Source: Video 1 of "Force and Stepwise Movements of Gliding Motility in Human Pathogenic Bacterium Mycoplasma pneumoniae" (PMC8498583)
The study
The authors use optical tweezers to measure the force of gliding in two strains, M129 and FH, of this human pathogenic bacterium, which binds sialylated oligosaccharides and glides on surfaces coated with them. They also compare binding and gliding speed.

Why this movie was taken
It is an example of the force measurement in strain M129. Cells were biotinylated and placed in a serum-coated glass chamber at 37°C. An avidin-conjugated polystyrene bead was held by a focused laser and attached to the back end of a gliding cell. Force is calculated from the distance between bead and trap centre, multiplied by trap stiffness. Single greyscale light-microscopy view, no fluorescence. The large dark ring with a white centre is the bead; the cell is much less conspicuous beside it. Recorded at 30 frames per second; the movie plays at 5 × speed. No clock or scale bar is visible in the frames supplied; the real time between movie frames and the bead size are not given.

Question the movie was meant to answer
How does the position of the bead behave over time when it is attached to a cell and held in the optical trap?

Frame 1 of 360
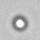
Mycoplasma pneumoniae M129 is a small, wall-less bacterium that glides with its attachment organelle, a protrusion at one pole, leading the way. From other work, complexes of the adhesin P1 and its partner P40/P90 cover this organelle and bind sialylated oligosaccharides, here supplied by serum glycoproteins on the glass. Many of these "feet" probably catch, pull and release in turn, driven by an internal core whose movements are thought to be powered by ATP, though how force reaches the adhesins is not settled.

The experiment gives this machinery a load. Avidin on the bead grips biotin on the cell's rear, so a gliding cell must tow the bead out of the laser trap, which pulls back like a spring. Displacement should grow until the pull of the bound adhesins balances the trap or their hold on the glass fails; the largest displacement gives the stall force.

At this moment the bead is a compact, nearly symmetrical ring, and it hides or outshines any cell, so neither the cell's outline nor its heading can be read. The slight mottling on one side of the ring could be the cell or compression. The trap centre is unmarked, so this position is only a provisional reference: one frame cannot show whether the cell is already pulling.

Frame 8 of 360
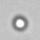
The cell has probably begun to pull: the bead's centre has moved by about half a percent of the bead's diameter in one steady direction. That is far too little to notice by eye but several times the scatter of single frames. Because the shift keeps its direction from frame to frame, thermal jitter, which should reverse, is a poor explanation.

A slow start is what a soft coupling would give. The avidin-biotin link and the flexible, wall-less cell body may stretch first, so that the feet advance on the glass before much of their pull reaches the bead. That is a guess, since the cell is still hidden. So is the starting load: the first frame need not show the bead at the trap centre, so the cell may already have been pulling.

The mottling of the bead's ring comes and goes between frames, so it is compression and gives no sign of where the cell lies.

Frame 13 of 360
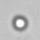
The cell is now towing the bead out of the trap. The bead's centre has moved on in the same direction, to about 1.5% of the bead's diameter from its start, and it travels roughly twice as fast as in the first frames. A pull that grows in a constant direction is what gliding should give, and the pick-up in speed fits a link or cell body that has come taut, though the link itself cannot be seen.

A pausing cell or a bead not coupled to the cell is now unlikely, unless the trap or stage is drifting. The trap's restoring force must rise with every step forward, but at this stage it does not yet visibly slow the cell.

The advance looks smooth. Many adhesin feet are probably bound at once, so single catch-and-release cycles would be averaged out or too small to resolve here.

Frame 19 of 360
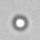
The cell keeps towing at the same pace. The bead has now moved about 2.6% of its diameter, in the same direction and without falling back, so the adhesins are gaining ground on the glass against a load that grows with the distance from the trap centre.

The speed has not dropped yet. Either the load is still small compared with the pull the bound feet can give, or the cell has force in reserve, with more feet taking up strain as the trap pulls back. The movie cannot tell these apart.

The cell itself is still not clear. There may be the first hint of a faint darkening just ahead of the bead, on the side toward which it is moving, where the front of a cell holding the bead at its rear should lie, but it is close to the background noise.

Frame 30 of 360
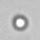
The cell tows the bead a good deal further, to about 4% of its diameter from the start, with most of this gain coming early in the interval and the bead slowing toward its end. Slowing while the feet are still gaining ground is expected if the trap's spring-like pull now takes up a larger share of the force the adhesins can produce.

A faint dark smudge is beginning to appear just ahead of the bead, in the direction of travel. It was not there in the first frames, so it is probably the front of the cell being drawn out from beside or beneath the bead, rather than debris that had been lying in view. It is weak and broken in single frames, so its shape and the attachment organelle cannot be made out.

The dark patches on the bead's own ring vary from frame to frame, and the ring is slightly darker on one side throughout, so they are more likely compression and optics than the cell body.

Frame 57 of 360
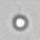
The cell still tows the bead but much more slowly: over this longer stretch the bead gains only about another 0.7% of its diameter, reaching 4.7%, a four- to fivefold drop in speed. The adhesins are probably nearing the load at which their summed pull only just exceeds the trap, although a cell slowing for its own reasons would look the same.

The smudge ahead of the bead has grown darker and now reaches back toward the bead's bright halo. This fits more of the cell's front end emerging from behind the bead as the feet advance. If so, the front is gaining ground faster than the bead, which would stretch the wall-less body or straighten it under tension. In M. mobile, a relative, cells tethered to a trapped bead likewise elongate and become visible as a spot when pulled (PMC4937208).

The patches on the bead's ring remain unreliable as a sign of the cell or of the bead's rotation.

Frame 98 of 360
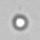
The cell pulls the bead on to about 5.7% of its diameter from the start, more slowly still. Roughly midway the advance seems to reverse: over a few frames the bead drifts back by about half a percent of its diameter, then regains the ground and passes it. Some feet may have lost the glass and let the trap draw the bead back until others took the load, but the excursion is only a few times the scatter, so this is tentative.

The smudge ahead of the bead has become its darkest so far and stays in line with the direction of travel. A structure absent at the start that gains contrast as the bead is towed toward it is most simply the front of the cell, with the attachment organelle presumably at its far end. Its outline is still too blurred to identify the organelle.

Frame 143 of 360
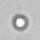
The cell now gains almost no ground: the bead stays about 5.7% of its diameter from where it began, with no net change over this interval that exceeds its scatter. The bead has not gone back either, so the adhesins are holding a load close to the most they have been seen to bear. This is the behaviour expected near stall, when feet probably go on cycling while their summed pull only matches the trap. A pause with the feet locked onto the glass would look the same.

The smudge ahead of the bead keeps its contrast, although it fades in and out of single frames. It may lie slightly farther out than before, but the bead's bright halo overlaps its rear edge, so a real advance of the cell's front is not yet certain.

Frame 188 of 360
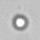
The cell holds its load and creeps forward slightly: the bead ends about 6% of its diameter from the start, a gain of some 0.3%. Slow creep at high load is what feet nearing stall could produce, with forward pulls only just outnumbering losses.

The front of the cell, if that is the smudge, has advanced more clearly than the bead. Compared with its position at the start of the near-standstill, it now lies some 3 to 5% of a bead diameter farther out, so the gap between it and the bead has widened. The attachment organelle may still be gliding forward while the bead is held back, so that the body between them is stretched. The cell's wall-less envelope would allow this. Part of the apparent shift could come from the bead's bright halo covering the smudge's rear edge, so the amount is uncertain.

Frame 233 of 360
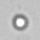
The cell's pull and the trap come close to balance: the bead edges on by about 0.3% of its diameter, to about 6.3% from the start, and then hardly moves. No slip larger than the scatter interrupts this, so enough feet stay bound to carry the load.

The smudge moves a further 2 to 3% of a bead diameter away from the bead and then steadies. If it is the cell's front, the attachment organelle has gone on gaining ground for longer than the bead has, and has stretched the body between them until tension stopped it too. A gap that opens gradually and then stops argues against fixed debris, which should keep its place on the glass.

The trap centre and stiffness are not shown, so the displacement cannot be turned into a force.

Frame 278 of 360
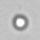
The cell neither gains nor clearly loses ground: the bead holds its displaced position, with a drift back toward the start of no more than about 0.3% of its diameter, near the scatter. The smudge also keeps its place, so if it is the cell's front, the whole cell has come to rest under tension between its feet on the glass and the trapped bead.

This is the clearest standstill so far, and it follows steady towing that faded gradually. That history favours a stall over an ordinary pause between gliding bouts, which would more probably begin abruptly. It also makes an uncoupled bead very unlikely, because a free bead would return to the trap centre and stay there. With many feet bound at once, the release of one could be covered by the others, which would explain why no slips show.

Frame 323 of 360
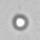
The cell continues to hold the bead out of the trap. The bead recovers the slight ground it had lost and ends about 6.5% of its diameter from its start, which is within the range over which it has been wandering. The smudge shows no lasting move, so the front of the cell, if that is what it is, neither advances nor is dragged back.

Such small wandering about a constant position is what a stall should look like, with the number of bound feet and their strain fluctuating around a mean that matches the trap. Thermal motion of the bead and frame noise would add to it, so the movements cannot be assigned to individual feet.

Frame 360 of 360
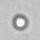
The cell ends the movie holding the bead about 6.3% of its diameter from where it began, with no further advance and no lasting slip. The smudge ahead of it also stays put. The adhesins keep their grip on the glass to the end, so the load has matched their pull without breaking it.

The most likely reading is a cell at or very near stall. Because trap force grows with displacement, the bead's resting position marks the largest net pull this cell has delivered. A cell that stopped for another reason at the same place cannot be ruled out from one trace.

To give a force, the displacement would have to be measured from the trap centre, which need not be the bead's position in the first frame, and multiplied by the trap stiffness. Neither is shown, nor is the real size of the bead.

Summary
*Mycoplasma pneumoniae* M129 grips sialylated serum glycoproteins on the glass through adhesin complexes on its leading attachment organelle. From other work, many of these feet probably catch, pull and release in turn. Avidin couples the bead to the cell's rear, so gliding must stretch the spring-like trap until pull and restoring force balance.

The cell tows the bead in one direction from the first frames. The total shift is small, about 6% of the bead's outer diameter or one-seventh of the width of its bright centre, so it is easily missed between neighbouring frames. After a slightly slow start, about 40% of the shift is present by frame 19, nearly two-thirds by frame 30, three-quarters by frame 57 and about 90% by frame 98. The rest comes by about frame 233, after which the bead only wanders around a constant position. If playback is 30 frames per second, a guess, frames 19, 57, 98 and 233 fall at about 3, 10, 16 and 39 s of real time, and the movie ends at 60 s. Meanwhile a faint smudge, absent at first, appears ahead of the bead and moves outward. It is probably the front of the cell.

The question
Attached to the cell and held in the trap, the bead moves away from its starting position, quickly at first and then ever more slowly, and levels off while the trap holds it. Frames 1 to 30 show most of the towing, frames 30 to 98 the slowing, and frames 233 to 360 the plateau, where cell and trap are balanced. The bead never snaps back, so enough adhesins kept their hold. This is the course expected for a cell pulling to stall. The trap centre, scale and stiffness are not given, so the stall force cannot be worked out from the movie. The faint background pattern does not shift with the bead, so the picture as a whole did not move, but drift of the trap, or of the stage if that pattern belongs to the camera, is not strictly excluded.

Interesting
First, the bead's advance slows with displacement. The gliding machinery may lose speed under load, although a stretching link or cell body, or a cell slowing for other reasons, could contribute. I am confident of the slowing, less of its cause. Tracking cells at several trap stiffnesses would test it: load dependence predicts slowing at similar forces, not similar distances.

Second, the plateau shows no clear slips. The only candidate comes earlier, at about frames 75 to 83, when the bead falls back by about a tenth of its final displacement and then recovers. In the paper's FH example a larger, abrupt fall-back, about a quarter of the distance gained, is plain, so a slip of that size would have been seen here. Many bound feet may share the load, so that one release is covered by others. My confidence is moderate that large slips are absent and low about their cause. Fast tracking while free sialyllactose reduces binding should reveal steps or slips.

Third, the smudge moves outward more than the bead while the bead has nearly stopped, roughly from frame 98 to frame 233. The front of the cell may go on gliding and stretch the soft, wall-less body, as bead-tethered *M. mobile* cells elongate under tension (PMC4937208). The bead's halo overlaps the smudge, so the amount is uncertain. A fluorescent attachment-organelle protein imaged with the bead would show whether the front outruns the rear.

